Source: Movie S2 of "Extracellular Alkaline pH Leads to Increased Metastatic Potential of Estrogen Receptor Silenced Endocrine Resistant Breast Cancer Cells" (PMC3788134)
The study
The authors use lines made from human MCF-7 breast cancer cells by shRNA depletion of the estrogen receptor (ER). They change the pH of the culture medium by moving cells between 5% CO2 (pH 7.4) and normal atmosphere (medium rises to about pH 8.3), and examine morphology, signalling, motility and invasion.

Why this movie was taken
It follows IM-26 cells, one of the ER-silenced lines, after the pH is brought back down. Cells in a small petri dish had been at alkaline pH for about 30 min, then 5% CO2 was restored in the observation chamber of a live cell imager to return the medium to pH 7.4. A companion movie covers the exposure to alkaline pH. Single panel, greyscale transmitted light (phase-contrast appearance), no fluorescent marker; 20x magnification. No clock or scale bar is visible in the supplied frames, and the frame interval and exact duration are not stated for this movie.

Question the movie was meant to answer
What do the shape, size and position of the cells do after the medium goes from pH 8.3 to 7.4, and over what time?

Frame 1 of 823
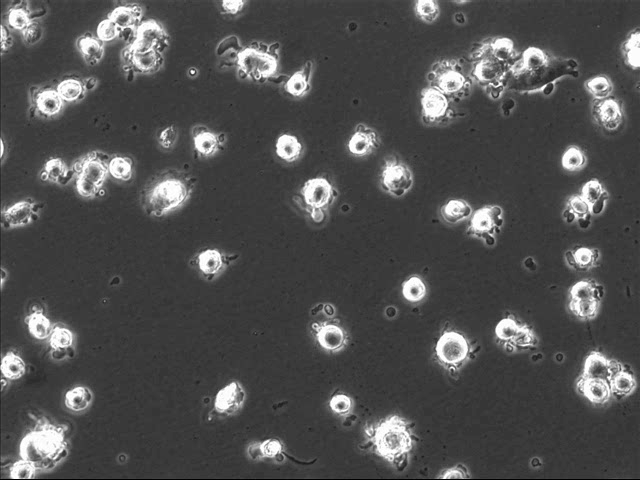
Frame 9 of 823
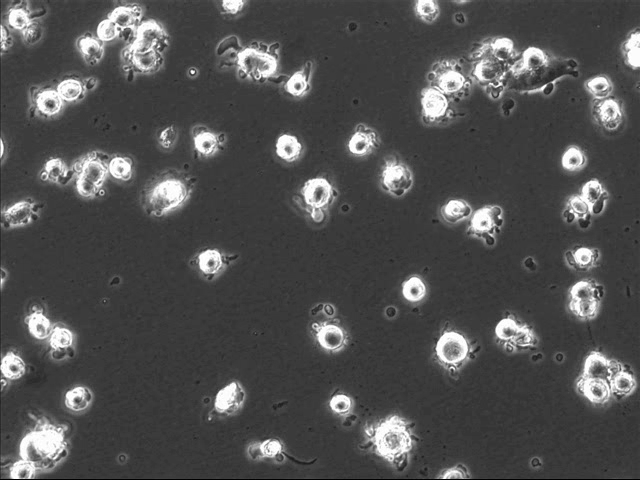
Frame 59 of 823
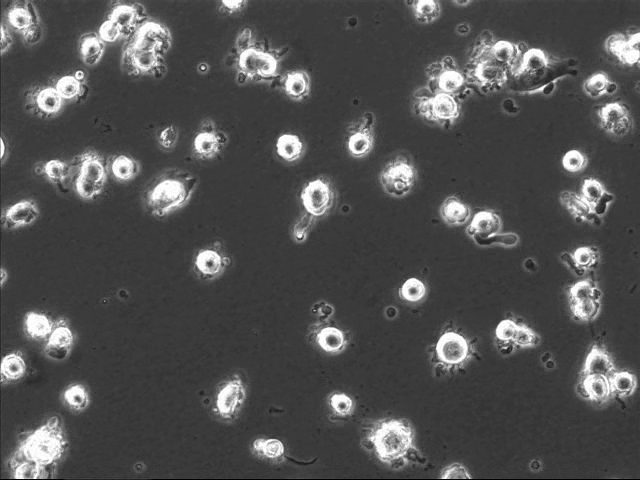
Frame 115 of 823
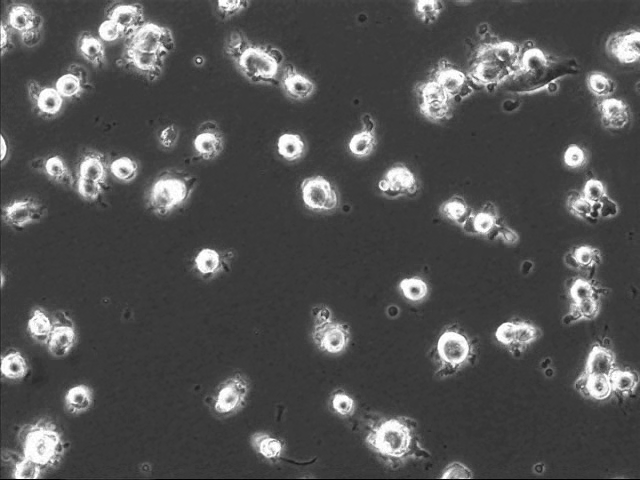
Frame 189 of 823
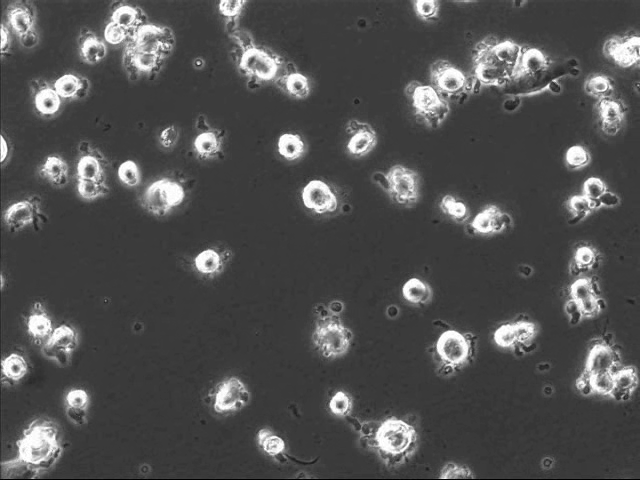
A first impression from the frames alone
One cell changes shape in the opposite direction to the rest. As displayed, this cell starts as a dark, flat spindle, narrows from about frame 411 with a bright curved body replacing it, and ends as a bright dome. Other changing cells mainly go from round to flat. In the probable true order it flattens during alkaline exposure while its neighbours contract. It may be stretched or freed by contracting neighbours, may respond differently to alkaline pH, or may be a flat cell hidden beneath a rounded one that moves off it.

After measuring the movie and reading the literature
Odd cell appears in footage played backwards
The cell that seems to round up while others flatten appears in footage that matches the companion exposure movie played backwards, and in the likely true order the change may be a contracting cell uncovering a flat one that was already anchored there.

What cannot be settled comes first. No label separates the bodies in this cluster, and the motion test that might have shown two cells was weak: the ball moves 1.2 to 1.5 times as much as the flat body, while a visible ball-on-flat-cell pair in the same field gives 2.4 to 4.9. One cell or two therefore stays open.

The first reader saw a flat dark cell become a bright dome while others went from round to flat. That change is on the screen, but its meaning depends on playback. Movie S2 is labelled as recovery at pH 7.4. All 412 of 412 decoded frames match Movie S1, the alkaline exposure, in reverse order, including the target region. The paper calls recovery another experiment, and Fig 1D shows cells I could not recognise here. S1 is probably the true order: drift and illumination settle at its start and Fig 1C is stamped that way. A bleb-asymmetry test gave no answer. Matching Fig 1C by eye suggests about one image per minute, so S1 covers about two hours, not the stated 39 minutes.

Read forwards, the medium turns alkaline and cells contract: 12 of 12 clearly spread cells that I marked by eye are contracted at the end. The right end of the cluster starts as a broad dome with a faint tail. Around images 25 to 45 its upper part pulls in and becomes a bright ball, and a dark flat body is seen beneath. The tail tip stays near x=650 and the lower edge hardly moves. The outline that looks newly spread was therefore mostly present already.

I favour two overlapping cells, one rounding and uncovering another, at about 55%. The main rival, about 33%, is a single cell that rounds in part and moves its body along an old protrusion. In its favour, the tail box darkens late, from mostly 55-99 to 117-168 dark pixels, with an empty control at 0 to 3. Against it, tail area shows no steady trend. Respreading along retraction fibres is known after mitosis, and rounding cells leave such fibres.

A true opposite response to pH is not excluded, but it rests on one object in contact with others, without a repeat, and the cause is untested. The parts of the paper I read and Figs 1, 2, 3 and 9 do not report this cell. What is left as new is mainly cautionary: S2 is not an independent record of recovery. A labelled, genuine recovery recording would be needed.

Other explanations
1. One cell that partly rounds and moves its body into its old protrusion (about 33%). For: late tail darkening with control near 0; weak ball/flat activity contrast. Against: tip and lower edge do not advance; tail area has no steady trend.

2. Passive stretching or release by contracting neighbours (about 6%). For: attached to a cluster. Against: tip does not advance. Force untested.

3. Opposite response specific to alkaline pH (about 4%). For: flat while 12 of 12 marked cells contracted. Against: one object, in contact, no repeat.

4. Focus or illumination (about 2%). Against: background is stable at 62-65 when the tail darkens; empty control 0-3.

On order, separately: S2 true and S1 the reversal (about 7%). The target would then contract on return to pH 7.4. Against: drift, illumination and Fig 1C order.

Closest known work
Nearest: PMC3788134 (source; passages and Figs 1, 2, 3, 9 opened): same footage; rounding and separation at alkaline pH. Left as new: that S2 is S1 reversed, and this one cell's history.

PMC5874017 (passages opened): same group; alkaline rounding and blebs in pII cells. No flattening exception in the passages read.

PMC10165398 (passages opened): rounding interphase HeLa cells leave retraction fibres. Similar remnants; different trigger.

PMC7614879 (passages opened): cells respread along retraction fibres into the old footprint, after mitosis. Resembles tail refilling.

No correction on the reversed movie was found in one search, which is not proof that none exists.

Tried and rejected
Independent recovery recording: rejected, 412 of 412 frames match S1.
Activity as proof of two bodies: weak, target ratio 1.2-1.5 against 2.4-4.9 in the control pair.
Fixed-tip tail area: inconsistent.
Whole-field area map: misses faint flat cells.
Bleb time asymmetry: null, no positive control.

